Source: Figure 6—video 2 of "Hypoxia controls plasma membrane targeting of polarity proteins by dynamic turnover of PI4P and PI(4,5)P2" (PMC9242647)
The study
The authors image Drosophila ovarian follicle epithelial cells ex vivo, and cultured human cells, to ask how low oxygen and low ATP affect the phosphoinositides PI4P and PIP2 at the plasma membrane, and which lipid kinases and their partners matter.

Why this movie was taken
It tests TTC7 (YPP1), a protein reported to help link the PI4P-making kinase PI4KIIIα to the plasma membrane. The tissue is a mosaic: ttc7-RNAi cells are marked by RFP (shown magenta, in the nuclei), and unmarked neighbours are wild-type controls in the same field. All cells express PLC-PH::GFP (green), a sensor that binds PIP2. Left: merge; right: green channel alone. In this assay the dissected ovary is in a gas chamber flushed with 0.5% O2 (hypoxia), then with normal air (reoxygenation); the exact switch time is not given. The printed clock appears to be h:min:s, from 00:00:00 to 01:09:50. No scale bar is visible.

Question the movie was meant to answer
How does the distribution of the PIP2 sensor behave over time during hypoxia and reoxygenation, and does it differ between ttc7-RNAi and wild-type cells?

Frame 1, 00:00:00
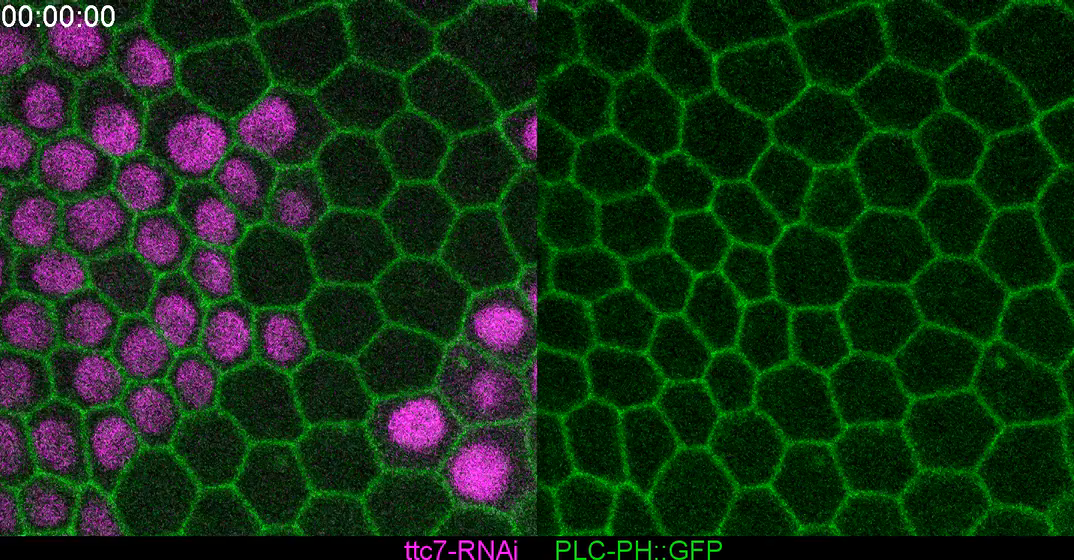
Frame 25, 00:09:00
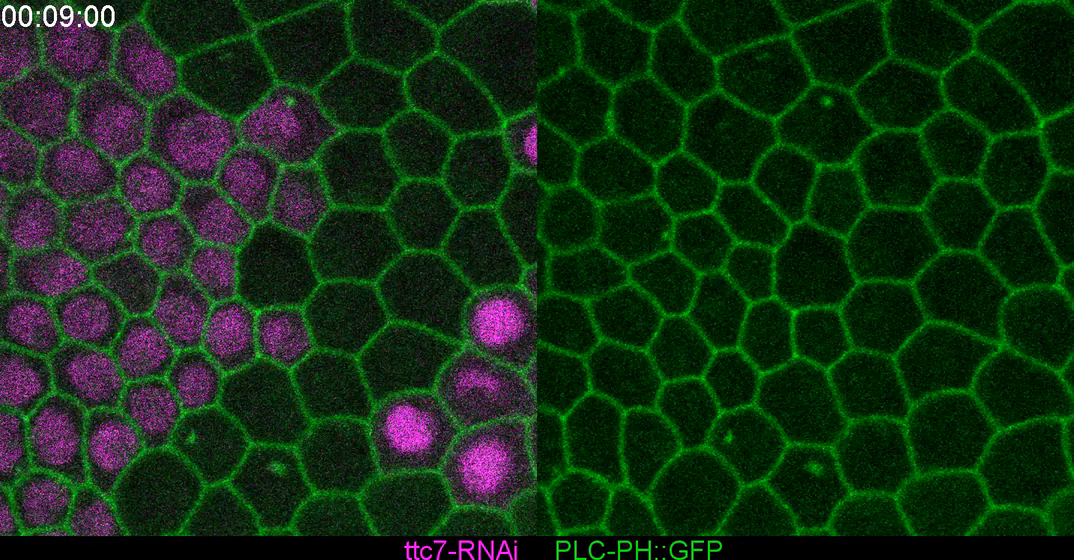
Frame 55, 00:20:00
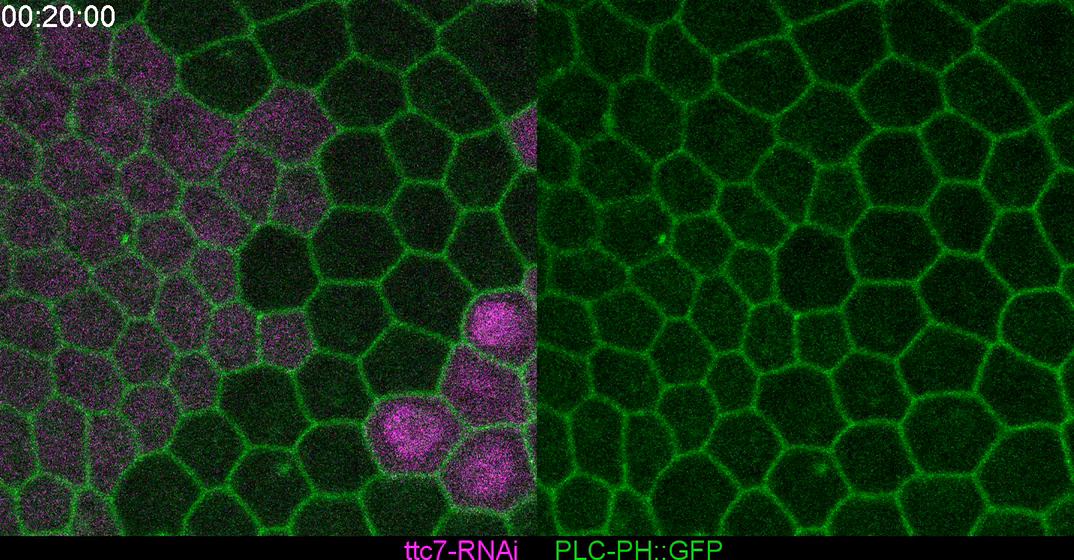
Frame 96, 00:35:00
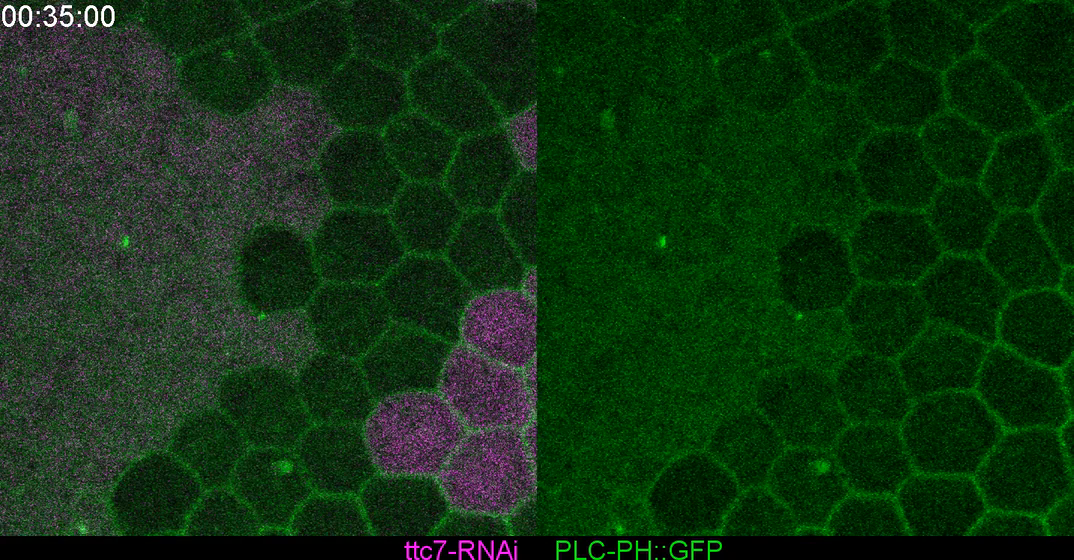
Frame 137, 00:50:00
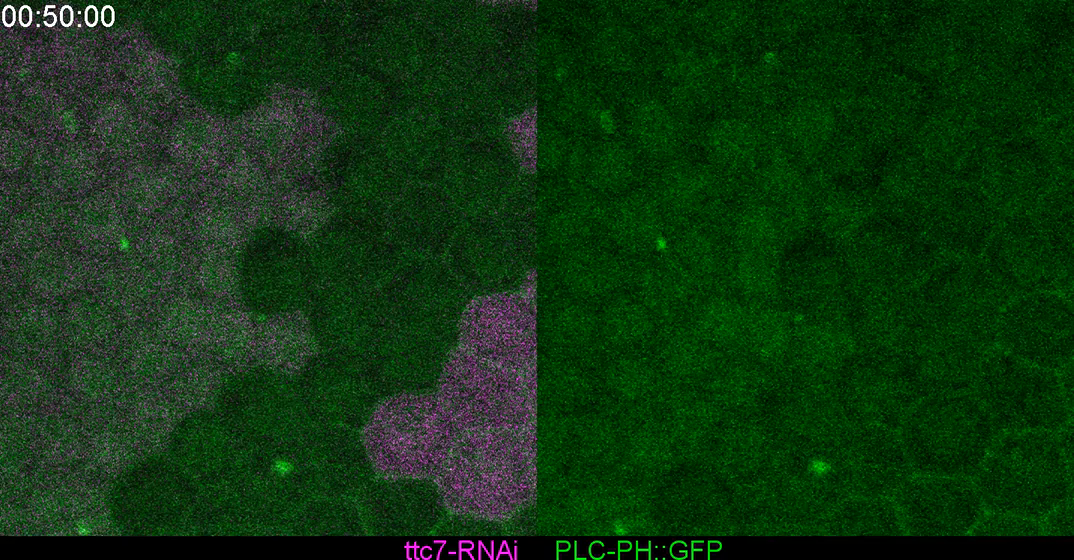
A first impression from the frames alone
RNAi cells of normal size and bright RFP keep PIP2 longest: possible TTC7 perdurance in a younger clone. Seen: the separate group has brighter nuclear RFP, cells that are not small, late RFP leakage, and borders that outlast most wild-type borders. The large clone has smaller cells, early leakage and early PIP2 loss. The notes mention regional stress or weak knockdown. A third option is clone age: a few-cell group may have been induced later, so inherited TTC7 protein could persist despite strong driver activity, giving normal size and near-normal PIP2 together. The group touches the field edge, so its true size is unknown. Perdurance alone does not explain the late RFP leakage unless TTC7 loss also affects energy state.

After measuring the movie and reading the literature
One ttc7-RNAi group escapes fast PIP2 loss
In one fly egg chamber, four cells marked as TTC7 knockdown kept a membrane lipid signal about as long as normal cells at the same position when oxygen ran out, while all 35 measured cells of a large knockdown patch lost it earlier; TTC7 itself was not measured, so the cause is untested.

When oxygen falls, follicle cells lose PIP2 from the plasma membrane, and TTC7 knockdown is reported to speed that loss and slow the return. A large RFP-marked clone here does so. A second marked group at the lower right does not show the faster loss. TTC7 level and clone age were not measured and cannot be obtained from these files, so what follows is a firm timing difference with an untested cause, in one group of one movie.

By the cytosolic rise of the sensor, which belongs to one cell, 4 of 4 group cells were later than 35 of 35 large-clone cells: 39-43 against 24-32 min, with wild type at 36. Borders agree: 39.9, 24.4 and 33.5 min, with 3 of 52 wild-type borders later than the group's median. The group is not unusually resistant, since wild-type cells just below it are as late or later and, corrected for position, it matches wild type. Cells are at least wild-type size; nuclear RFP is brighter in 3 of 4, and leaks about twice as late in 3 of 4. The group continues beyond the frame.

A younger clone with leftover TTC7 is not favoured. Methods describe one heat shock three days before dissection, and a younger clone should have accumulated less RFP, not more. Late RFP leakage is also unexplained.

Two accounts remain close. Weak effective knockdown fits the wild-type-like loss, because large-clone cells beside late wild-type cells still fail early, so position alone is not enough. Recovery lags touching wild-type cells in 3 of 4 group cells. Against it, RFP is bright, and by the position fit the recovery delay is as large as in the large clone near its boundary. A slower local energy failure fits the late leakage. Against it, the lag from leakage to PIP2 loss is longer than in almost all large-clone cells for 3 of 4 group cells, although the ratio of the two times is not raised. Reading RFP leakage as energy state is inference.

No second example appeared in five other movies; in the other ttc7 movie with two clones both lost the PI4P sensor early, and the rest were measured crudely.

Figure 6A crops this group out and 6A' pools cells, so the difference between clones is unreported. The nearest paper is the source itself; uneven or delayed RNAi is an ordinary caveat. The finding is a caution about choosing cells to quantify. Staining TTC7 in timed clones, with control-RNAi clones at the same position, would decide it.

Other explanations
1. Regional or cell-state energy difference as main cause (about 38%).
For: RFP leakage (an energy sign only by inference) is about twice as late in the group; WT recovery is strongly positional (R2 0.94); u50 divided by each cell's own leak time is not raised (1.55-2.20 against 2.28 [1.55-2.83]).
Against: the lag from leak to PIP2 half-loss, taken as a difference, is longer than the large clone's 95th percentile (16.2 min) in 3 of 4 group cells (13.2, 16.7, 21.2, 21.8), so the ratio result is not robust. Large-clone cells beside late WT cells still fail early.

2. TTC7 perdurance in a later-induced clone (about 12%).
For: could give normal size and near-normal loss together.
Against: Methods give one heat shock with dissection 3 days later, so clones should share an age; leaky FLP before it makes older clones, only residual FLP after it makes younger ones. A younger clone should have had less time to accumulate RFP, yet 3 of 4 nuclei are brighter. Late leakage is unexplained. Clone size cannot be used because the frame cuts the group.

3. Focus or display artefact (about 5%).
For: larger nuclear sections may reflect focal plane; magenta whitens group borders in the merge.
Against: green-only border and cytosolic measures agree; drift about 2 px in hypoxia.

4. Cell size alone protects (very low).
Against: large-clone cells 34 and 39 (5,622 and 6,043 px) reach 25% at about 30-31 min like their clone-mates; area against loss rho 0.02, n=24.

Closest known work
PMC9242647 (source, opened): nearest known result. Same movie; reports ttc7-RNAi cells as one class with faster PIP2 loss and slower recovery, milder than for Rbo. Left as new: one marked group in that movie has WT-like loss, n=4 cells.
PMC7202031 (opened, passages only): states that RNAi and mutant clones suffer a time lag/perdurance; same general idea, no TTC7, lipid or hypoxia assay.
PMC5217119 (not opened, abstract): GAL4::UAS variegation in the follicle lineage; a lead only.
PMC4169162 (not opened): FLP-line clone patterns in the ovary.
PMC11661448 (not opened): TTC7-PI4KA-EFR3 structure, no mosaic data.

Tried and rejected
A fixed-band border measure gave false early drops when borders moved; replaced by tracked profiles. Linear position fits under-describe the late bottom strip; quadratic fits and touching neighbours were added. Size as predictor rejected. RFP as predictor inside the large clone: raw rho 0.60 with late loss (p 0.002) vanished once position was removed. Normalising PIP2 loss to each cell's RFP leak gave opposite answers as ratio and as difference, so it decides nothing. Cell 143's leak time is weak because its nucleus is only partly in section. Border timing in other movies without drift correction was too crude for a claim.

